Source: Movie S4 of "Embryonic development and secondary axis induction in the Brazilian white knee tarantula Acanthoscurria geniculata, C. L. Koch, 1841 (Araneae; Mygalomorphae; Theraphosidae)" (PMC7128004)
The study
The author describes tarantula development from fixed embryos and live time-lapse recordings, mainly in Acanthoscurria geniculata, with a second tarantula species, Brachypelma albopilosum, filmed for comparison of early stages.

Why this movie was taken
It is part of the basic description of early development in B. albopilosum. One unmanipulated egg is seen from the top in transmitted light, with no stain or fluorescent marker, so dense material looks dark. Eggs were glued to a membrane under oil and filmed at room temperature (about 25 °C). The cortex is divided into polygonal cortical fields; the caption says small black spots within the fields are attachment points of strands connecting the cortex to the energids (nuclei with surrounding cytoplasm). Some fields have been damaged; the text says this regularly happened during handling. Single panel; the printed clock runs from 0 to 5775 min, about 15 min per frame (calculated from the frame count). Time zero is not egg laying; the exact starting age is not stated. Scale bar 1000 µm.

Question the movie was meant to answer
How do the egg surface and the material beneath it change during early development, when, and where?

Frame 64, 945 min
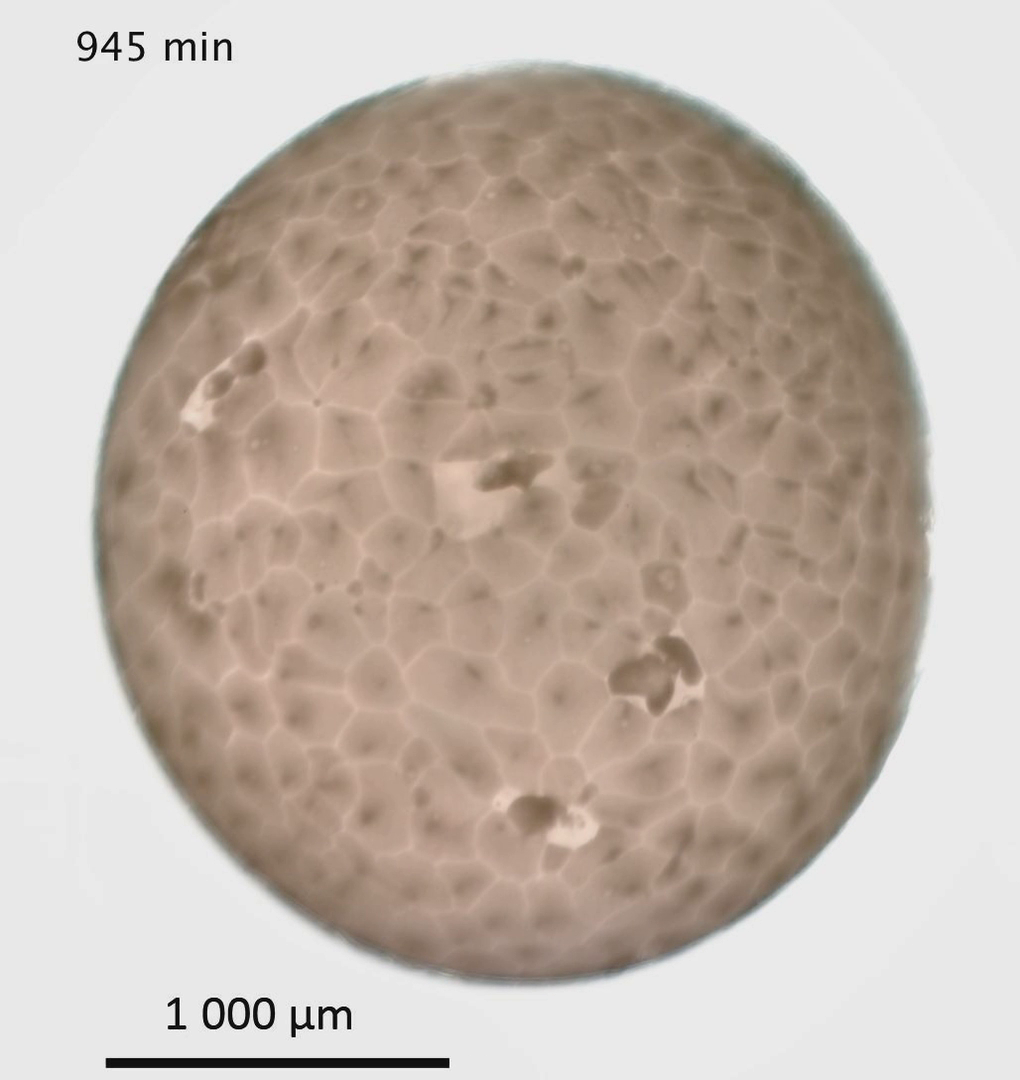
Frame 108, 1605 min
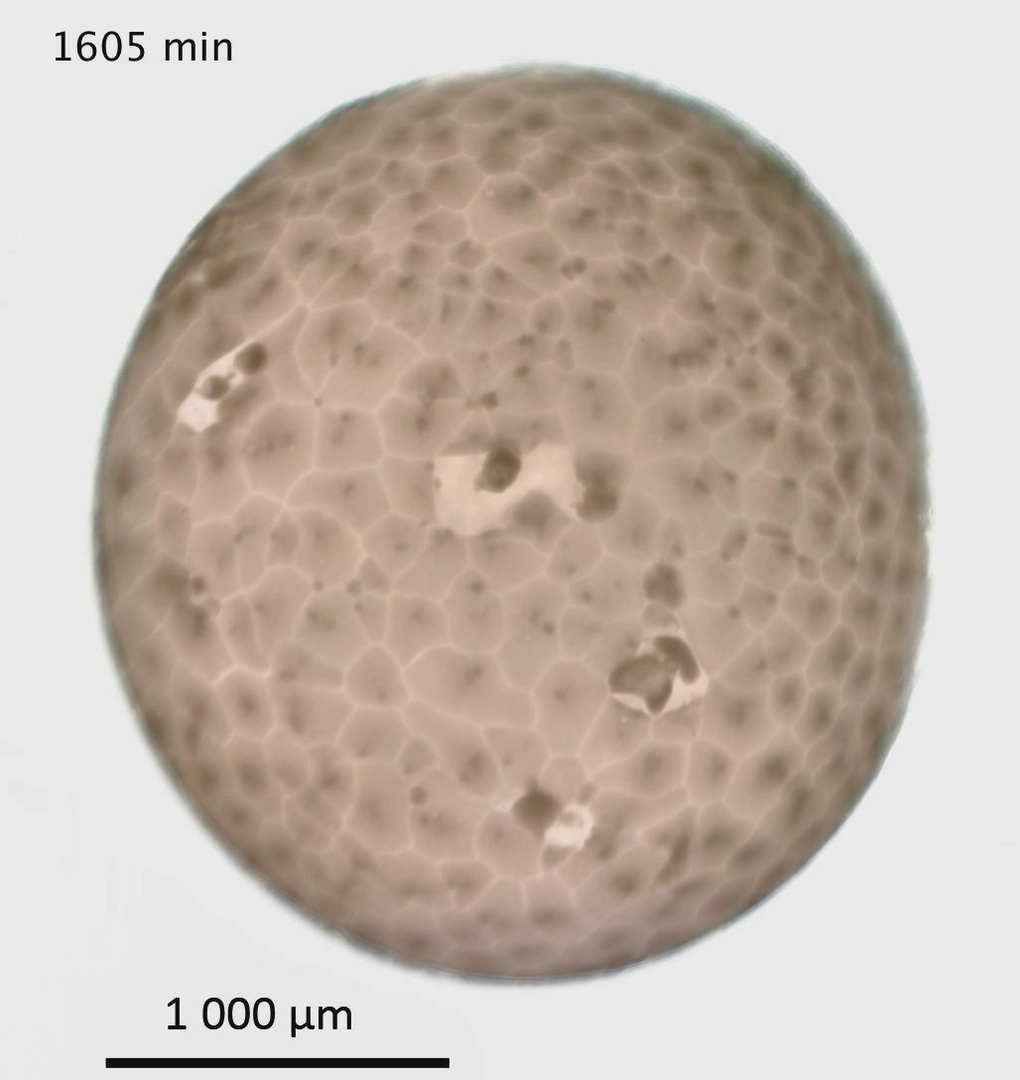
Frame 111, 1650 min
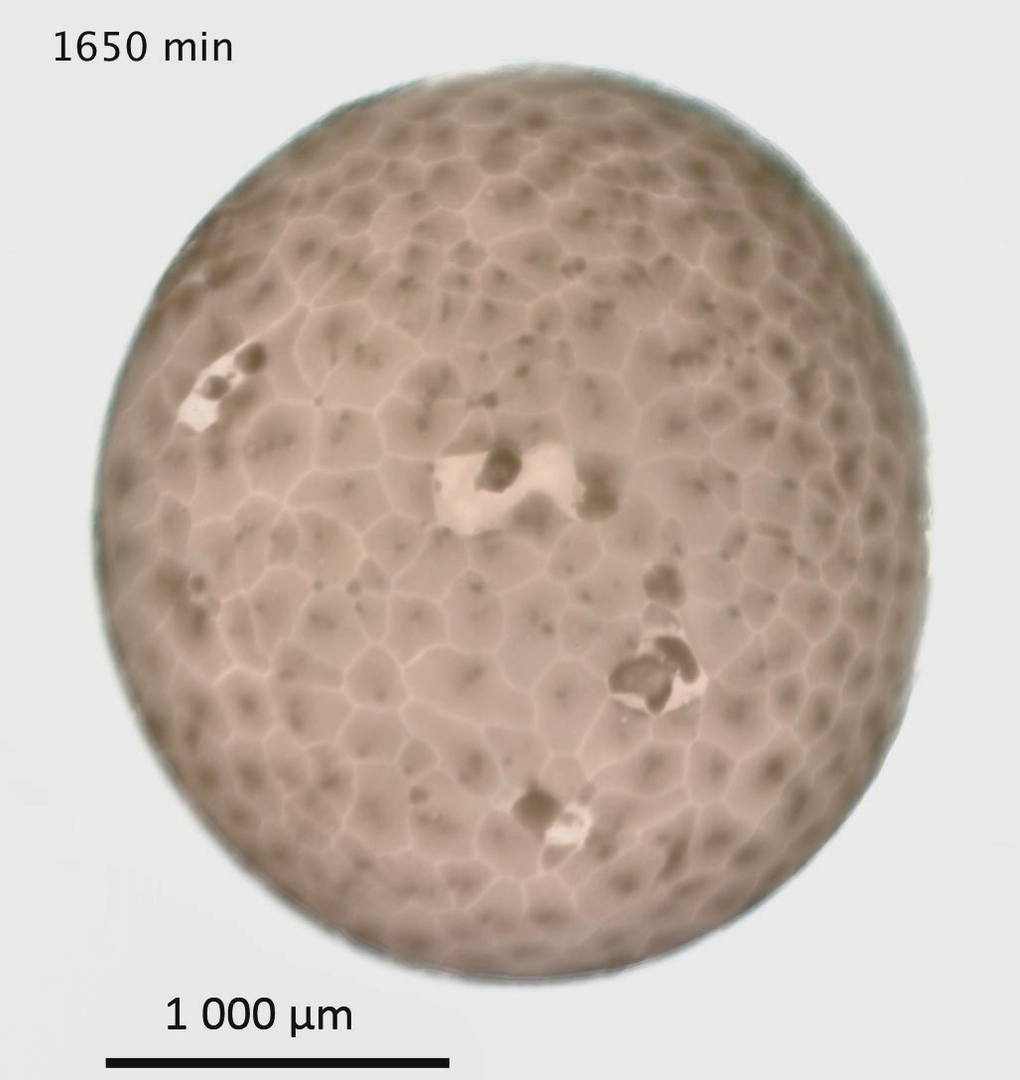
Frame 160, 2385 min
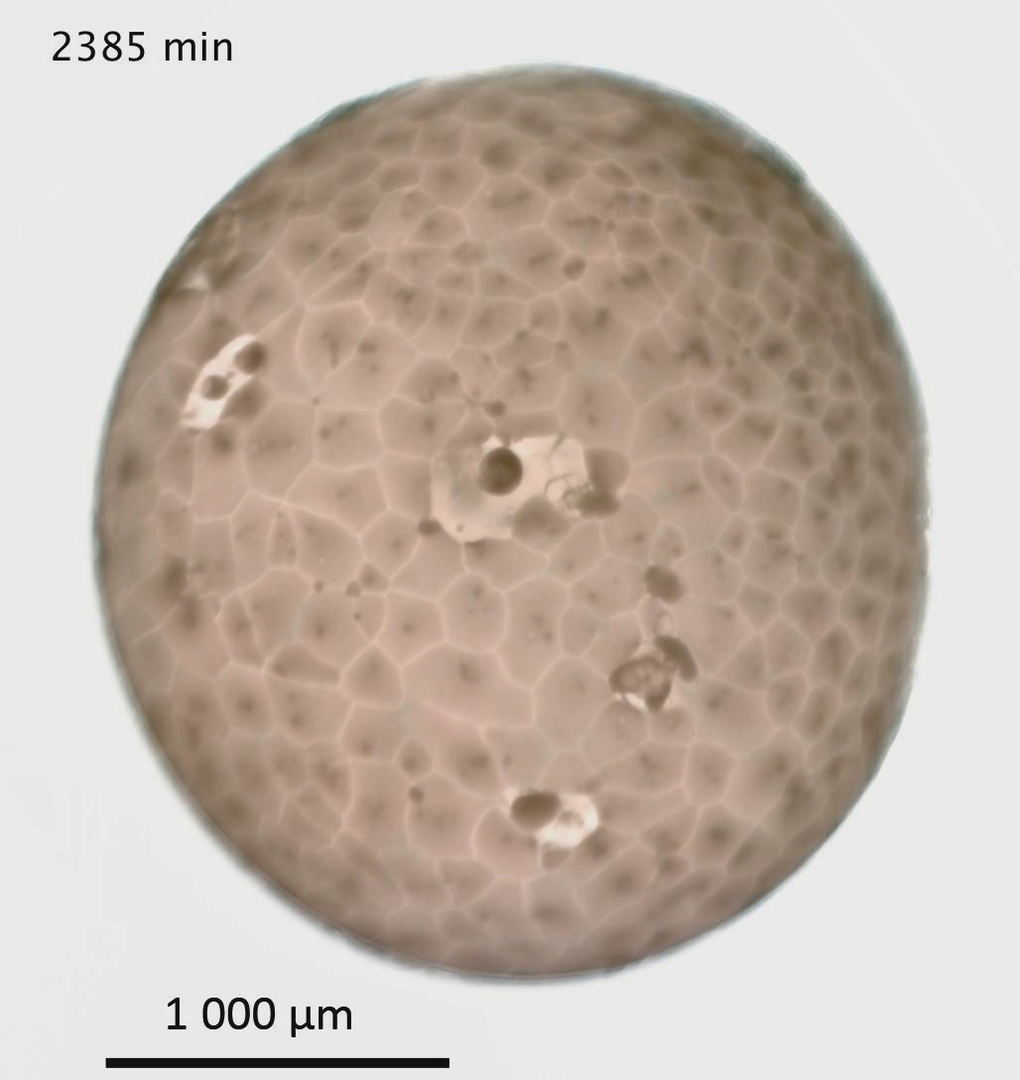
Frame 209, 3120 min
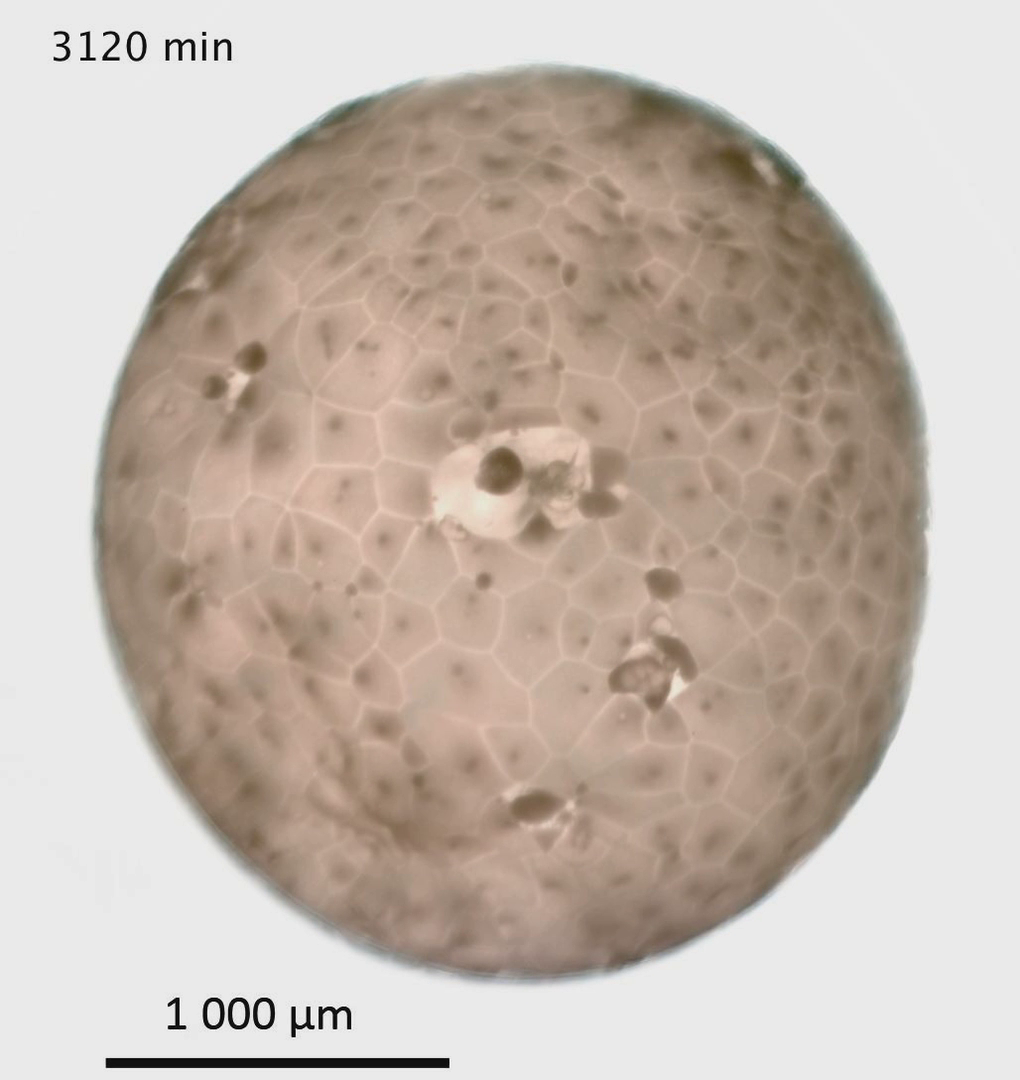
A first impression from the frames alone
The egg's main surface changes may form one slowing series, with the contraction falling where a further bout might be expected. The notes place internal field remodelling at about 400-660, 960-1250 and 1700-2150 min, contraction at about 3000-3480 min, doubling of bodies at about 3825-4095 min (laggards to 4515) and a second doubling from about 4700 to 5600 min. The midpoints lie roughly 10-20 h apart. The early bouts could therefore be surface echoes of energid divisions still hidden in the yolk, with the contraction occupying one cycle. The intervals are uneven and the early bouts show no visible doubling, so this is a hypothesis. If true, a plain transmitted-light movie would report hidden nuclear cycles before energids can be seen.

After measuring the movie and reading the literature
Tarantula egg surface stirs in slowing rounds
In three tarantula eggs of one species the surface became active in three separate rounds with a longer second gap, before or (in two eggs, for the third round) while nuclei arrived; hidden nuclear division could explain this, but no nuclei were counted.

No test of the central claim, that nuclei divide during the early surface bouts, is possible here: no nucleus is labelled or counted. One further test came out partly against the reading. In two other eggs the strong repeated order of the main egg was not found.

What is seen is still substantial. A tarantula egg hides its first nuclei in yolk, yet its surface becomes active in bouts. In the main egg, local texture change rises at median 555, 1215 and 2100 min, in 65, 63 and 61 of 65 tiles, and in all nine broad regions. Background and drift do not explain it. The gap lengthens from 645 to 885 min. Each bout runs from right to left, and places that lead once lead again (rho 0.80 and 0.65); 21 rotated comparisons never reach this. The spread grows from 150 to 375 min.

The same analysis on two S2 eggs finds three bouts and a longer second gap in both. Three of three eggs of this species therefore agree on number and slowing. They disagree on pace: about 1140-1290 and then 1935-2055 min. Their third bout is broad and overlaps energid arrival, so it may not match the third bout here. Search windows were set after viewing the curves. The A. geniculata eggs were inconclusive.

Later, bodies divide visibly in the main egg at about 3850-4095 min, with left laggards near 4400-4500, and again from about 4965 min at upper right and later at lower left. Automatic counts rise without clean doubling.

Contraction, at about 3105 min, lies near the middle of a pause of about two cycles. Its onset does not run right to left and is unrelated to bout 3's order. Its place in the series is a timing inference from one egg, helped only by a statement that contraction coincides with the first asynchronous division round in Parasteatoda.

Hidden energid divisions remain the best reading, about 0.55, because the cortex is tied by strands to energids and later visible divisions have comparable gaps. A cell-cycle-timed cortical rhythm or separate developmental steps remain live alternatives. The author already makes the division reading for one bout in S3; Figs 2 and 3 show no such series, and Figs S2-S4 were unavailable. Slowing cleavage cycles are general, so this is a new case of a known kind. Counting stained nuclei in siblings fixed before and after a bout would decide it.

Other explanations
1) Cortical contractility timed by the cell cycle without needing nuclear division: 0.2. For: would also give repeated, ordered, slowing bouts. Against: nothing here discriminates; needs a nuclear label or division block.
2) Separate developmental steps (field formation, strand remodelling, energid approach): 0.2. For: bout 1 coincides with sharpening of fields; S2's third bout overlaps energid arrival; order not kept there. Against: in the main egg three bouts share one phase map that rotation destroys, and bouts 2 and 3 precede visible energids.
3) Imaging artefact or temperature steps: 0.05. For: some sharp peaks shared by both S2 eggs (about 1245, 1605, 2955 min) look global; room temperature was +/- 2 degrees. Against: flat background, little drift, delays of 100-350 min across one egg, and the two S2 eggs peak at different times.
4) Contraction is separate and merely masks or delays the cycle: about 0.7 for the contraction part, given its different order.

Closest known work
Nearest: PMC7128004 (source, opened): same idea for one bout in S3. Left as new: three bouts in each of 3 eggs, their lengthening gap, and a repeated order in one egg.
PMC4982120 (Parasteatoda, opened): divisions synchronous to 64 cells; the first asynchronous round coincides with contraction. Same: contraction in a division round. Differs: another spider; no serial early surface bouts in passages read.
PMC3141654 (Cupiennius, opened): egg appears to contract because of frequent divisions, subsiding after about three cycles. Differs: after energids surface; early hidden synchrony assumed.
PMC9259616 (cricket, opened): cycles lengthen 49 to 87 min and lose synchrony, in labelled nuclei. Differs: nuclei seen, insect.
PMC10978805 (review, opened): lengthening, desynchrony and mitotic waves are general.
PMC6264906 (starfish surface contraction waves): abstract opening only, not opened.

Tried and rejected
Whole-egg frame-to-frame change shows clearly only the first bout because regional delays smear the others. A fourth bout near 2570 min: weak and disordered. A general travelling order: tested in two S2 eggs and not supported. Shared sharp peaks in S2: likely global artefacts. Automatic counts as proof of doubling: ratios about 1.6 and 1.2, with false positives on debris. S1 as a cross-species repeat: too weak. Contraction as an ordered member of the series: order test mainly negative.

